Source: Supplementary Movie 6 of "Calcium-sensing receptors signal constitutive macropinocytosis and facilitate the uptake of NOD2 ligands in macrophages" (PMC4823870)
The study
The authors compare macropinocytosis, the actin-driven uptake of extracellular fluid, in unstimulated and growth factor-stimulated phagocytes. They test the roles of extracellular calcium and the calcium-sensing receptor CaSR.

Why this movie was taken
To follow Rho-family GTPase activity in living primary human monocyte-derived macrophages. Cells were transfected with PBD(Pak)-YFP, a biosensor that binds GTP-loaded (active) Rac1 and Cdc42; brightness shows where the probe is. Single greyscale channel, one panel, live spinning disc confocal in calcium-containing medium, one image every 15 s for 5 min (20 frames). No clock, label or scale bar is visible. The caption describes resting, untreated cells. Unsure: Supplementary Movie 7 has the same probe, interval and length, but with the CaSR antagonist NPS2143 (10 µM) added immediately before imaging; nothing printed in the frames tells the two apart, so the treatment should not be assumed.

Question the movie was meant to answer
Where in the cell is the biosensor, and how do its distribution and the cell edge behave over the recording?

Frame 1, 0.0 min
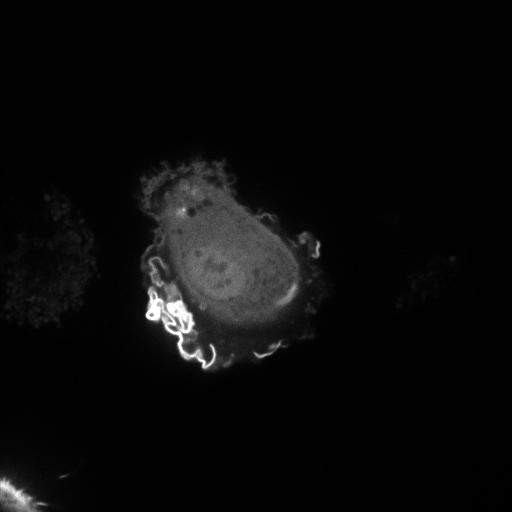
This is a human monocyte-derived macrophage that samples its surroundings by macropinocytosis. GTP-loaded Rac1 and Cdc42 drive branched actin assembly under the plasma membrane, raising sheet-like ruffles; some fold back or close into cups, and those that seal trap extracellular fluid in macropinosomes. Work on human macrophages indicates that they do this constitutively, driven by extracellular calcium sensed through CaSR (PMC6176211). The recording asks where these GTPases stay active and how the edge behaves. Nothing printed in the frame gives the treatment, but the companion NPS2143 recording picks up this same cell later, so this is its untreated, resting baseline.

At this moment GTPase activity is strongly polarised. PBD(Pak)-YFP is concentrated in looping, convoluted folds along one flank, with shorter arcs at other margins. These thin folds far outshine the thicker cell body, so the probe is probably recruited to active Rac1/Cdc42 there rather than merely filling more volume. The lacy fringe at the narrow end carries much less probe, so membrane folding and strong recruitment do not always coincide. A crescent also lines the broad end of the cell body. The unbound pool fills the cytosol and nucleus, leaving probable nucleoli and several vacuoles dark. The vacuoles could be earlier macropinosomes, but one frame cannot show their origin.

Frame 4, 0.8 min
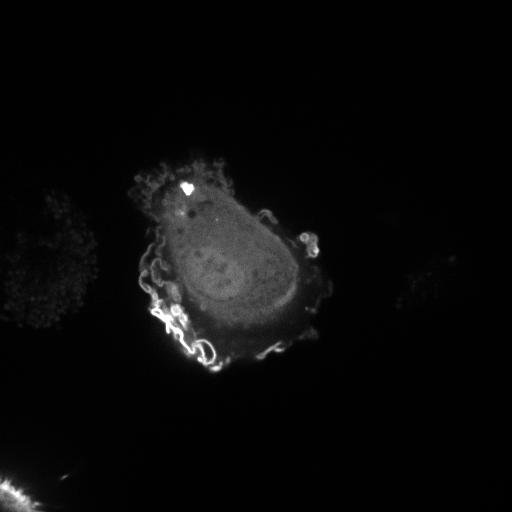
Rac1/Cdc42 activity is being redistributed along the margin within tens of seconds while the cell body stays put, as expected if local activation and GTP hydrolysis keep turning the ruffles over. In the dominant flank, the tangled inner folds and the thick outer knot beside them both thin and lose PBD(Pak)-YFP, while the thin rim toward the narrow end gains signal, extends and begins to curl. At the other end of this flank, an open arc has curled round into a nearly complete loop. This fits a ruffle closing into a macropinocytic cup, although one optical section cannot show whether it has sealed. The cluster across the cell moves the opposite way from the main tangle: its labelled membrane signal nearly triples and a small ring resolves in it.

Near the narrow end, an intense patch was absent at 0.3 min, appeared by 0.5 min and then doubled in area by 0.8 min. It is probably a new burst of GTPase activation in a compact fold, though a structure entering the focal plane could look similar. The crescent at the broad end has meanwhile lost about half of its excess over the cytosol but is still there.

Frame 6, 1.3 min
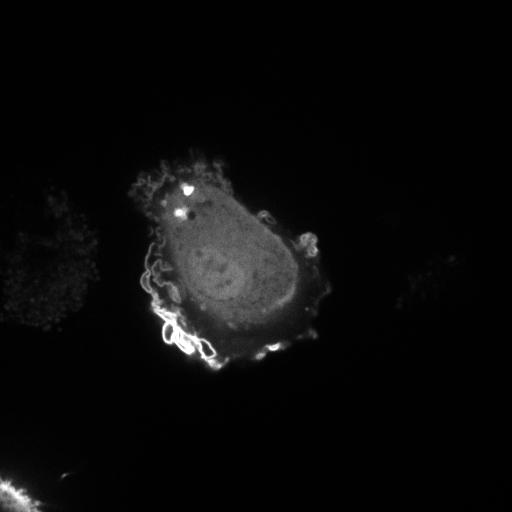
The macrophage keeps raising new membrane from the flank where Rac1/Cdc42 activity is already highest, as if active GTPase and actin assembly sustain ruffling there. A labelled arch projects outward from this flank by 1.1 min and forms an almost complete ring by 1.3 min, with more loops packed beside it. The inner folds keep losing PBD(Pak)-YFP, so activity is shifting to the outer edge. The older loop has narrowed but remains strongly labelled at the margin. That suits a cup being drawn together, but there is no sign of internalisation or probe release to indicate a sealed macropinosome.

Elsewhere the sites behave independently. The cluster across the cell reaches its peak at about 1.1 min and is only beginning to dim and lose its sharp rings by 1.3 min, while a fold at the broad-end margin thickens and brightens. Beside a vacuole, a focus that had stayed faint since the start surges within half a minute into a second intense compact patch, perhaps a dorsal ruffle seen in cross-section or rising into focus. The broad-end crescent holds at its weakened level, so activity there is low but sustained.

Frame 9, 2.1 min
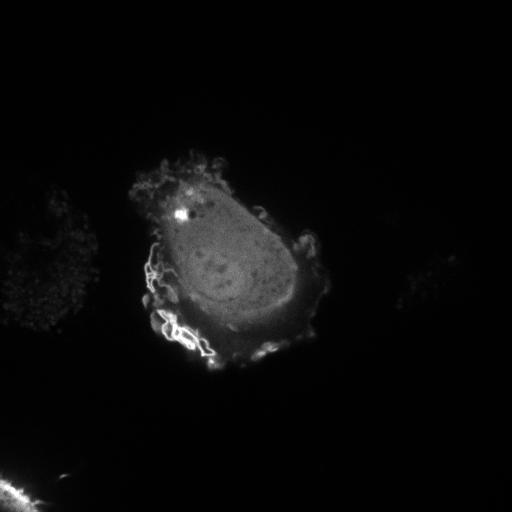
The macrophage is now switching Rac1/Cdc42 off at several sites while sustaining or raising activity at others, so each ruffle seems to run its own cycle. The compact patch nearest the narrow end shrinks by 1.6 min and is nearly gone by 2.1 min, a visible life of about 1.5 min; its neighbour beside the vacuole stays intense. PBD(Pak)-YFP also falls in the broad-end margin patch and in the cluster across the cell, whose loops now blur and open, as if membrane relaxes after activity drops. The cytosolic pool hardly dims, so bleaching is an unlikely cause.

In the dominant flank, the labelled band splits. Folds toward the narrow end brighten and crumple together, while the rest thins and a weakly labelled lobe appears outside it. The outermost membrane is therefore not always the most active, qualifying the outward shift I described. The older loop becomes narrower and angular but stays at the margin, favouring collapse or continued folding over visible macropinosome uptake.

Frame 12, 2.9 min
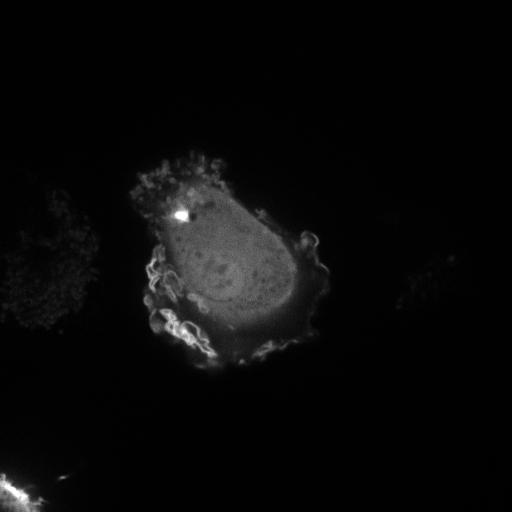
The macrophage is moving Rac1/Cdc42 activity to new sites as its dominant ruffles decline. On that flank, PBD(Pak)-YFP falls progressively while the folds persist and one loop opens into a broader arch. Membrane shape thus outlasts peak GTPase activity here, probably because actin already assembled takes longer to dismantle. The broad-end crescent also fades almost completely by 2.9 min, while the cytosolic pool stays fairly steady.

Meanwhile, a small focus appears at the cell-body edge beside the nucleus at 2.4 min and grows into paired lobes, with the adjacent faint fold rounding into an oval. The lobes arise in place rather than travelling from the margin, so a new dorsal fold is likelier than an internalised macropinosome, although focus could contribute. The cluster across the cell sharpens again into a labelled arc, and recruitment spreads along the neighbouring edge, so its earlier blurring was not a final collapse. The patch beside the vacuole barely moves or dims; its persistence suggests a stable structure or probe aggregate as alternatives to a ruffle.

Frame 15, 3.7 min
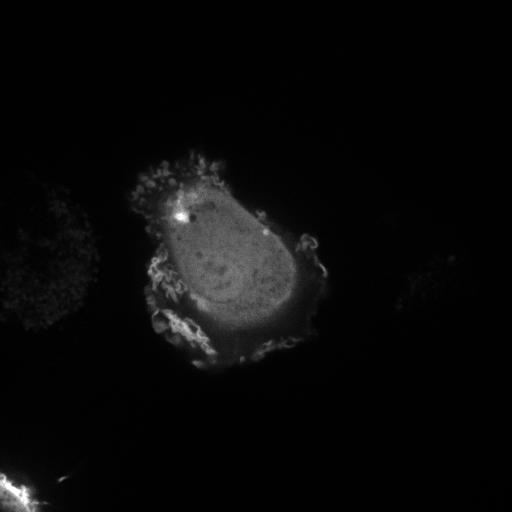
The macrophage is winding down Rac1/Cdc42 activity in its dominant ruffles, and the membrane there now collapses instead of holding its shape. PBD(Pak)-YFP keeps falling along the flank while the open arch narrows and crumples into its neighbours; in epithelial cells, switching Rac1 off likewise lets ruffles buckle and collapse, probably because contraction is no longer opposed by actin growth (PMC8042924). The adjacent oval buckles into small folds by 3.4 min, and the paired lobes beside the nucleus merge into a diffuse band against the cell body. No labelled vesicle moves inward and no new dark vacuole appears in the cell body in this plane, so folding back into the surface is likelier than macropinosome uptake.

Activity continues elsewhere on a smaller scale. A focus on the opposite cell-body edge, faintly present at the same place since about 1.6 min, flares at 3.7 min; it is an established small site and not a new fold. The arc near the loop cluster brightens and then holds. The patch beside the vacuole shrinks and dims, with a tiny satellite flashing beside it at 3.2 min and a faint extension growing toward the narrow end; this weakens my suggestion of a stable structure or aggregate, though focus could contribute.

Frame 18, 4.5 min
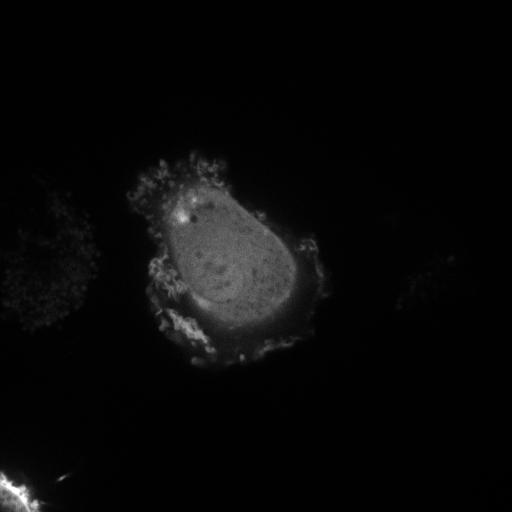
The macrophage is letting Rac1/Cdc42 activity run down across most of its ruffles without starting a comparable burst elsewhere. In the dominant flank, PBD(Pak)-YFP keeps fading, and the rounded pocket at its outer end, still open at 3.9 min, crumples by 4.2 min. Falling activity alone would not rule out uptake, since macrophage cups need Rac1 switched off before they can close, but many collapse or tubulate instead (PMC8203412). Here neither a labelled vesicle nor a new dark vacuole appears inward of the pocket, so a failed cup is likelier, although a sealed vacuole could have left this plane. In the cluster across the cell, the loop flattens while its neighbouring arc straightens and dims to a streak. The cytosol hardly changes, so net loss of active GTPase is more likely than bleaching alone.

The patch beside the vacuole briefly holds its brightness, then fades and spreads while its extension resolves into a small separate focus. This further weakens the aggregate idea. The flare on the opposite cell-body edge is over by 3.9 min, but a faint focus stays at the same place, which fits a fixed site with flickering activity better than a passing vesicle. The narrow-end fringe keeps rearranging with little probe.

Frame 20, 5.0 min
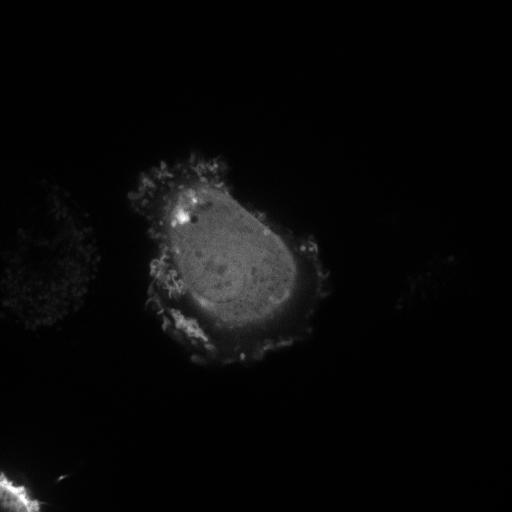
The macrophage is restarting Rac1/Cdc42 activity at small sites on the cell body while its large peripheral ruffles keep declining. The patch beside the vacuole regains PBD(Pak)-YFP and tightens, so its fading at 4.5 min was a pause and not the end; a satellite focus returns by 4.7 min where one flashed at 3.2 min. The broad-end edge, almost unlabelled at 2.9 min, forms a small labelled hook by 5.0 min, probably a new fold. The fixed focus on the opposite cell-body edge brightens again in place, as a site that is repeatedly reactivated would. Fine detail sharpens, so a focus shift may contribute.

The dominant flank dims slowly into curled remnants, and the loop cluster is reduced to two rounded spots beside an arc fragment. These spots stay at the margin, so they could be folds in cross-section or small vesicles. The companion NPS2143 recording opens on this very image, so the decline up to here belongs to the resting cell and cannot be put down to CaSR inhibition; ruffle turnover without replacement is the simplest reading, with a response to imaging possible.

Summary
Macrophages build macropinocytic ruffles where GTP-loaded Rac1/Cdc42 promote actin assembly; ruffles that close and seal trap fluid. PBD(Pak)-YFP reports those active GTPases, with an unbound pool in cytosol and nucleus. At 0.0 min this macrophage concentrated activity in convoluted folds along one flank, with smaller sites around the margin. By 1.3 min, new arches and near-complete rings were projecting from that flank, a cluster across the cell had nearly tripled its signal and peaked, and two compact patches glowed near the narrow end. One patch was nearly gone by 2.1 min; the other persisted beside a vacuole. From 2.1 to 2.9 min the flank lost probe faster than shape, and by 3.7 min its folds were crumpling. By 5.0 min dimmer, curled remnants were left, with mean signal in the flank down by more than half, while small fixed sites on the cell body flickered back on. The body itself barely moved, and no macropinosome, labelled or dark, could be followed inward. The cell seems to run many local, semi-independent activity cycles, with net activity falling in this plane.

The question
Active Rac1/Cdc42, as reported by the probe, is mainly in folds and loops at the cell edge, strongly biased to one flank (0.0 and 1.3 min), and in compact patches on the cell body. Recruitment is dynamic: the edge extends and curls into rings until about 1.3 min, then dims, crumples and fragments (2.9, 3.7 and 5.0 min), while the cytosolic pool does not fall. This is the resting baseline: the companion NPS2143 recording (Movie 7) starts from this movie's last image of the same cell. The decline here therefore came before any drug effect, and Movie 7's further loss of ruffles continues a fall already under way, which weakens the pair as proof of inhibition in this one cell. Decline is not the rule at rest, since ruffles carrying a PtdIns(3,4,5)P3 probe persist for 10 min in the resting cell of Movie 4. The frames do not show cup sealing or uptake, separate Rac1 from Cdc42, or exclude focus effects. Measuring the drug's effect needs vehicle controls and many cells.

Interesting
The narrow-end fringe stays folded and keeps rearranging with little probe throughout. These may be older folds or retraction-type membrane needing little Rac1/Cdc42 activity. In Movie 7 the fringe also fades and flattens, so it may still depend on the same signalling, or it may retract or leave focus. Co-imaging a membrane marker and F-actin, with acute Rac inhibition, would test it.

The patch beside the vacuole surges at about 1.1 to 1.3 min and then persists, dimming and recovering in place; a smaller focus on the opposite cell-body edge flickers at one spot from about 1.6 min. They could be recurrent dorsal-ruffle sites or, for the patch, signalling at the vacuole membrane; an aggregate is less likely. Volumetric imaging with fluid-phase dextran, FRAP and a binding-dead PBD would separate these.

A labelled neighbour at the field's edge brightens slightly by 5.0 min while this cell's ruffles fade. This suggests that cells cycle out of step and argues against bleaching alone, although only part of that cell is visible, so focus could contribute. Longer recordings of many whole cells, with a stable baseline before NPS2143, would test for unsynchronised bursts and separate them from the drug's effect.

